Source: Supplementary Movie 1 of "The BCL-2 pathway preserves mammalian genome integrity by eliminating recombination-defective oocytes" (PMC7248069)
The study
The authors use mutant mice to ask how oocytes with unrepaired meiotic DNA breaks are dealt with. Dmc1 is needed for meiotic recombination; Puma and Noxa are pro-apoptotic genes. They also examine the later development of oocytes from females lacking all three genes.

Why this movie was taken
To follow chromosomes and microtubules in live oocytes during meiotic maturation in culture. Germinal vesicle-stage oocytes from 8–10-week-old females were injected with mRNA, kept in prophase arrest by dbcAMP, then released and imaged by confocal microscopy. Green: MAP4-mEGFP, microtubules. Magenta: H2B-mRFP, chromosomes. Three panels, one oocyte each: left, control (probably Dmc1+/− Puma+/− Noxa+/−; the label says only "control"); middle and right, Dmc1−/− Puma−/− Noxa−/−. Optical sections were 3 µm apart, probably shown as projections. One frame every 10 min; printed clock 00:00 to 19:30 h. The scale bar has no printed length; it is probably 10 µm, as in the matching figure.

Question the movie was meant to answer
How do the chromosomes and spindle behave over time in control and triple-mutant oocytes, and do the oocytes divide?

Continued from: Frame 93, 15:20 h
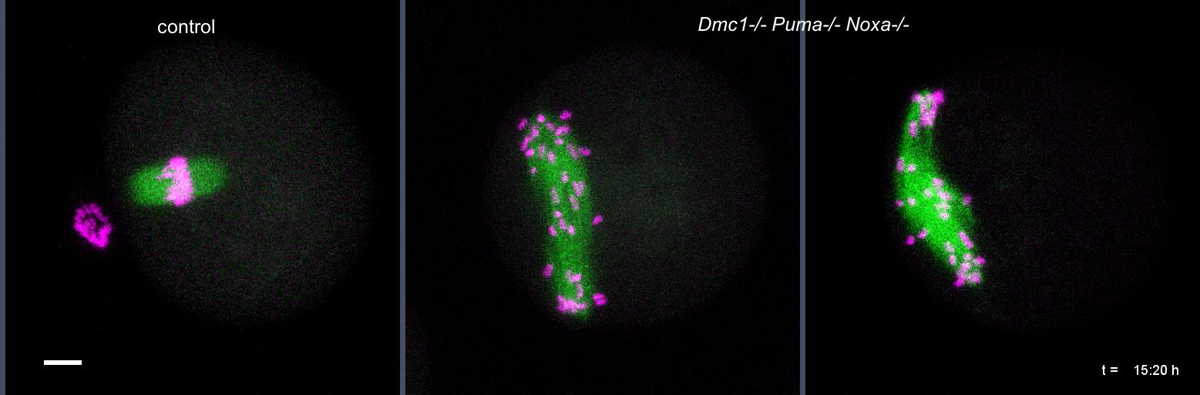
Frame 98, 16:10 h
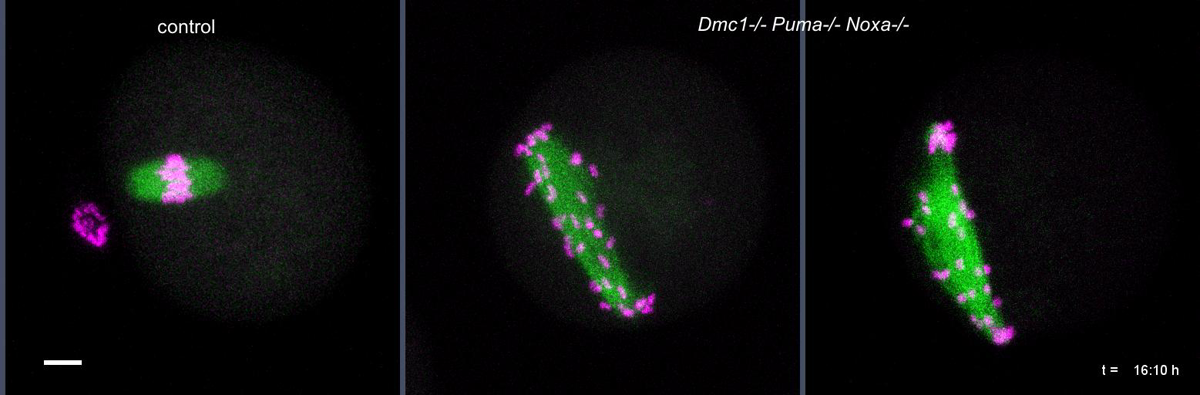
The right-hand mutant's spindle goes through another cycle of shortening and stretching, and its poles narrow as univalents pack onto them. Its curve straightens by 15:30 as it loses about a fifth of its length. It then lengthens steadily to about 1.4 times that by 16:10, more than twice the length of the control's metaphase II spindle. The loose group at one pole condenses into a tight knot on a thin microtubule stalk, and a smaller knot forms at the other end. Probably these univalents have both sister kinetochores attached to the same pole, or are carried there by dynein. Many others stay along the spindle's broad middle, so this is not anaphase.

The middle spindle keeps nearly the same length while tilting. Its univalents bunch toward the ends at 15:40–15:50, then spread evenly along it by 16:10. Univalents can therefore regroup without a marked length change, so the two are not strictly coupled.

Neither mutant divides. The control holds metaphase II unchanged.

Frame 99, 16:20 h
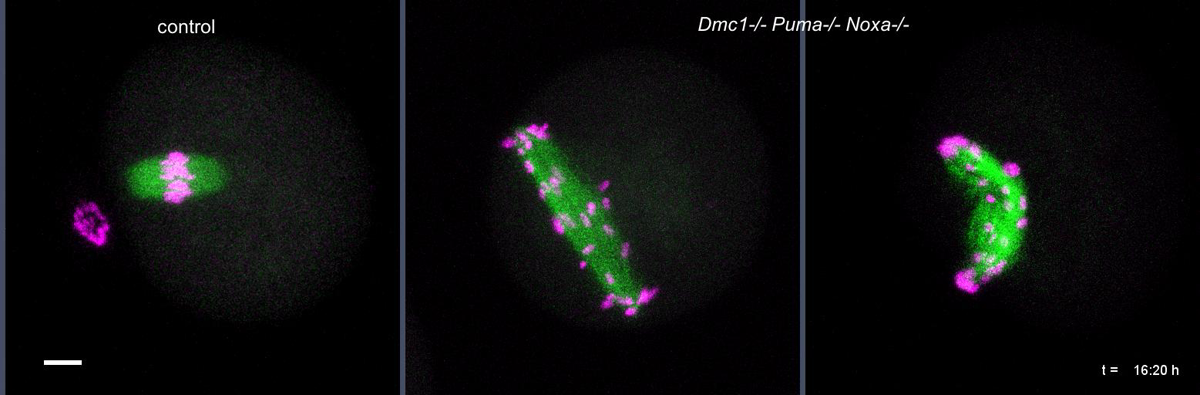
The right-hand mutant's spindle buckles into a C within ten minutes, yet its poles keep their univalents. Its ends come about a third closer together, while the length along the curve falls by about a fifth, so bending and shortening both contribute. Unlike at 14:40, large univalent clusters stay on both poles, further loosening the link between pole spacing and chromosome return.

The bend now bulges toward the oocyte interior, whereas at 15:20 it bulged toward the nearest cortex. Pressure of the convex side against the cortex cannot explain this bend. Perhaps the poles are held at or near the cortex while outward sliding continues, forcing the middle inward; a curved spindle rolling on its axis could also reverse the apparent bend. Many univalents remain along the arc, MAP4 is densest on its convex side, and no furrow appears.

The middle spindle hardly changes, and neither mutant divides. The control stays in metaphase II.

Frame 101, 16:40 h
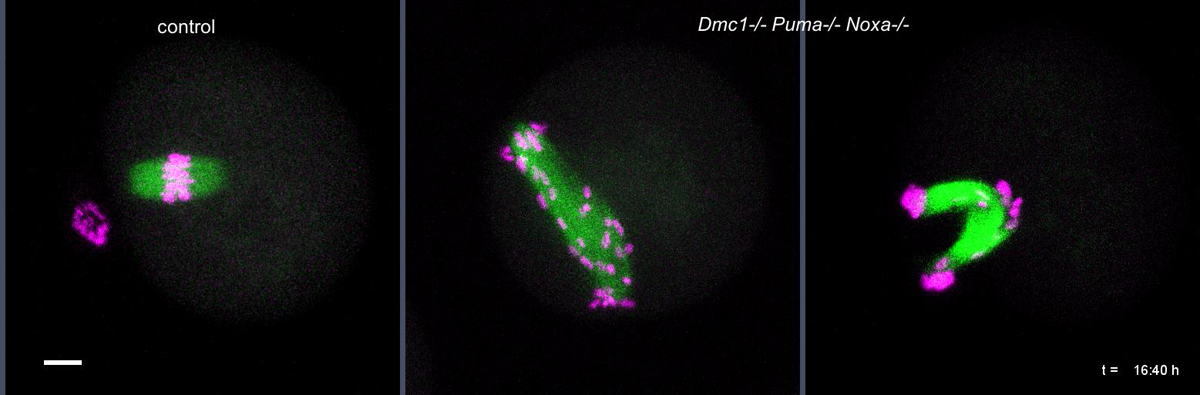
The right-hand mutant may be starting anaphase, because its spindle arms clear while a cleft appears between its poles. At 16:20 about half of the H2B signal lay along the arc, away from the poles. By 16:40 the poles have gained part of it as compact masses, and the rest, a little over a third of the total, gathers mainly on the outer side of the bend, leaving both arms nearly clear. The spindle folds further, bringing its poles about 40% closer together at the oocyte's edge, while its curved length barely changes. Diffuse cytoplasmic MAP4 thins in the mouth of the C at 16:30 and is gone there by 16:40, though it still fills the oocyte body. The cortex has therefore probably folded in between the arms, perhaps by furrowing, although the membrane is unlabelled. MAP4 becomes dense along the whole arc, as might happen when Cdk1 activity falls and midzone microtubules bundle, although tight bending also packs microtubules.

The buckling at 16:20 may therefore have been the start of this change. Univalents could be sorted unequally here because no partners guide them. Earlier clearings reversed, so lasting clearance or midzone pinching is needed to confirm anaphase.

The middle spindle curves slightly, its univalents still spread along it. The control holds metaphase II.

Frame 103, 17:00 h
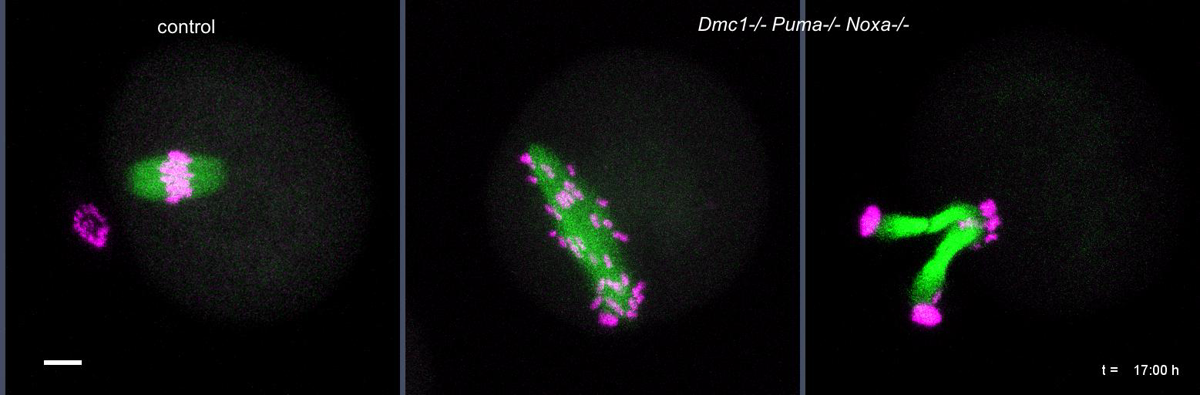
The right-hand mutant probably has entered anaphase I and begun an abnormal attempt to divide. Clearance of its spindle arms, which earlier reversed, now lasts: the chromosomes at both poles stay in compact masses for 20 minutes while the arms lengthen and thin. The C sharpens into a V, and its poles move outward and about a third farther apart. Both poles now lie beyond the main body of the oocyte, with no diffuse MAP4 between the arms, so each arm probably sits in its own narrow bulge. By 17:00 a narrow MAP4-poor line crosses one arm and the other narrows slightly. The line could be an antiparallel overlap that excludes MAP4, or a furrow compressing the arm; the membrane is unlabelled.

About a third of the H2B signal remains at the bend, facing the oocyte interior. If both arms are cut, both polar sets could be expelled, leaving the oocyte only this remainder. Checkpoint silencing despite missing chiasmata is possible but unmeasured.

The middle mutant's univalents gather at both ends at 16:50, then one end thins out; it does not divide. The control holds metaphase II.

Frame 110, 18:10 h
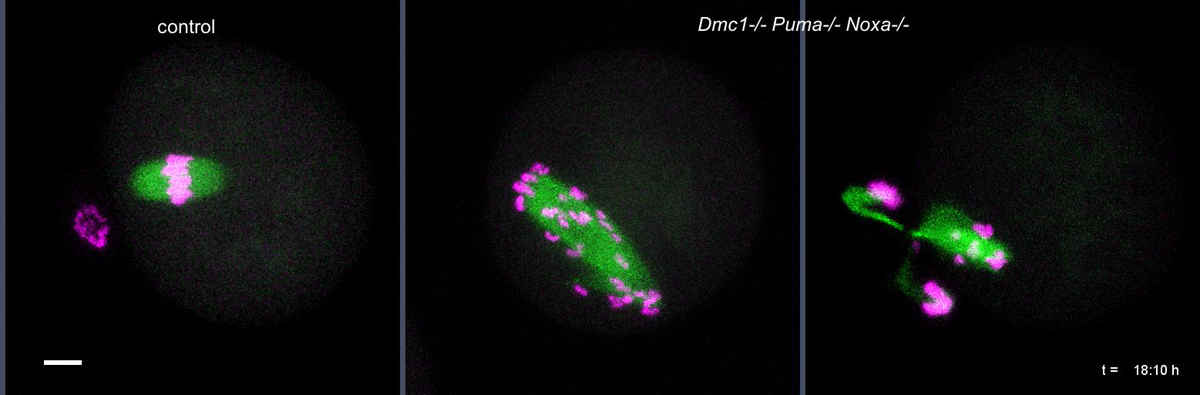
The right-hand mutant completes most of an abnormal first division, so losing Dmc1 does not absolutely block anaphase I. Its two chromosome masses never return, and both arms are squeezed where they meet the bend. The MAP4-poor line persists at this site, fitting a midzone overlap within a furrow. By 17:40 the arms converge on one neck, so one ring may be closing around both. The space between the arms still lacks diffuse MAP4, however, so the result could be one forked polar body or two; without a membrane marker this stays open. By 18:10 only a thin, partly interrupted thread joins one arm, the other has faded, and a small chromosome lingers near the neck.

The chromosomes kept inside, about a third of the H2B signal, acquire a swelling microtubule mass from 17:40, which elongates by 18:10, probably a second spindle. The egg would then be severely aneuploid, with most chromosomes expelled.

The middle mutant's univalents part at 17:20, but refill the gap by 17:40 as its spindle broadens, so it remains undivided. The control holds metaphase II.

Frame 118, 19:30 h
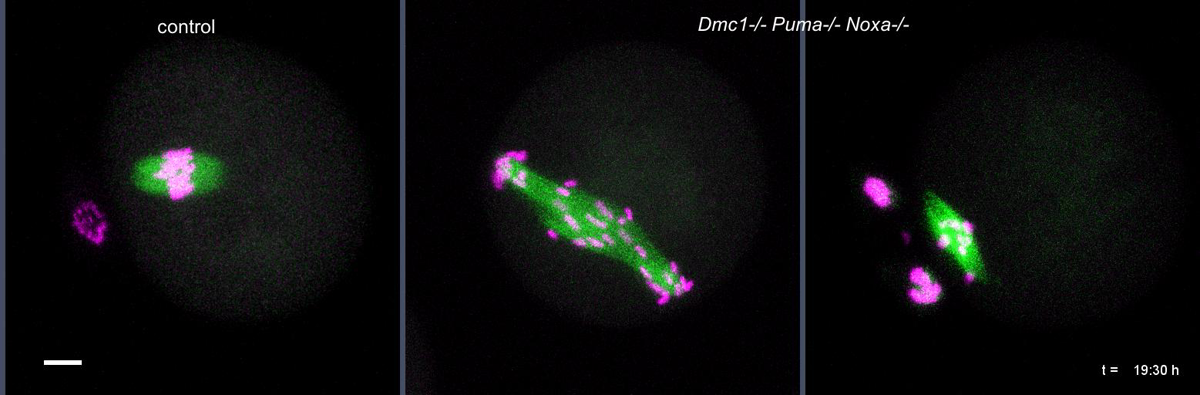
The right-hand mutant finishes the microtubule side of its abnormal division and builds a second bipolar spindle around the minority of chromosomes it kept. The arms fade by 18:20, and by 18:40 MAP4 has gone from around both expelled masses, although a weaker signal stays on the masses themselves. Disassembly could do this. Polar-body lysis could too, but the control's lysed polar body lost MAP4 from its chromosomes as well, so lysis is less certain here. The small chromosome at the former neck is left off the spindle. The new spindle is compact at 18:40, then lengthens, tapers at both ends and turns by 19:30. Fewer than a dozen bodies, some perhaps clumps, gather loosely around its middle without a tight plate. If their sisters remain paired, they could biorient, so this egg may reach a metaphase II-like state while severely aneuploid.

The middle mutant's spindle narrows around a gap at 18:50, but univalents refill it by 19:00. It ends about a fifth longer, clustered at both poles, with many univalents between, undivided over ten hours after the control's anaphase. The control holds metaphase II. Without Dmc1, alignment fails in both oocytes; division is blocked or late and badly unequal.

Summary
Oocytes leaving prophase arrest must build a spindle, align chromosomes under balanced tension, and divide unequally. All three oocytes resumed meiosis and had spindles by 02:30, so Dmc1 is not needed for these steps. The control carried fewer, larger bodies, consistent with bivalents, and aligned them by 05:00. Its spindle moved to the cortex, its chromosomes parted by 08:30, and the midzone was gone by 09:50. It built a second spindle at once and held a compact metaphase II plate from about 12:20, although its polar body probably swelled and lysed at 13:40–13:50.

Both mutants carried many small bodies, consistent with univalents, which moved between spindle ends and middle without forming a complete plate. In Mlh1−/− oocytes, univalents also travel from end to end of the spindle, and the checkpoint usually keeps the oocyte arrested (PMC3898714). The mutant spindles repeatedly overstretched, bent and shortened, probably because chiasmata were missing. The middle oocyte never divided. The right-hand oocyte cleared its spindle arms at 16:30–16:40, expelled about two-thirds of its H2B signal by about 18:10, and built another spindle around the rest.

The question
The movie answers partly. The control aligns, divides unequally and re-forms a metaphase plate (09:10, 13:40, 16:10). Triple-mutant chromosomes stay scattered along long, unstable spindles (09:10, 13:40, 16:10), apart from brief, loose crowding at the middle (03:40 in one, 05:10–05:40 in the other). One mutant remains undivided at 19:30; the other divides about eight hours after the control and very unequally. Alignment failure is clear in both mutants, but division is variable rather than absolutely blocked.

One control and two mutants cannot give frequencies. The movie does not prove that the small bodies are univalents, measure checkpoint activity, or show membranes. Without a Puma−/− Noxa−/− control, attributing the defect to Dmc1 loss rests on its known recombination role.

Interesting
1. The right-hand mutant's spindle folded so that both polar chromosome masses left the oocyte (16:20–18:10). Cytoplasm was already missing between the two arms at 16:40, so the cortex probably folded in between them early. Poles held near the cortex could drive this. The expulsion is fairly certain; the cause, and whether one or two polar bodies formed, is not. Membrane and actin labels would help, with laser cutting of one pole's cortical contacts.

2. Mutant spindles lengthened and shortened repeatedly, often as chromosomes moved to and from the poles (14:10–15:20). Outward sliding may lack restraint from bivalents. Confidence is moderate: the coupling was inconsistent and tilt contributes. Three-dimensional tracking with partial kinesin-5 or chromokinesin inhibition could test this.

3. Fewer than a dozen retained bodies, holding about a third of the H2B signal, sat within a bipolar spindle soon after the abnormal division (18:40–19:30). A reduced chromosome set may thus suffice, perhaps using inherited organizing centres. The spindle is clear, but its stability is unknown. Centromere counts, pericentrin labelling and longer imaging, with or without chromosome removal, could test this.

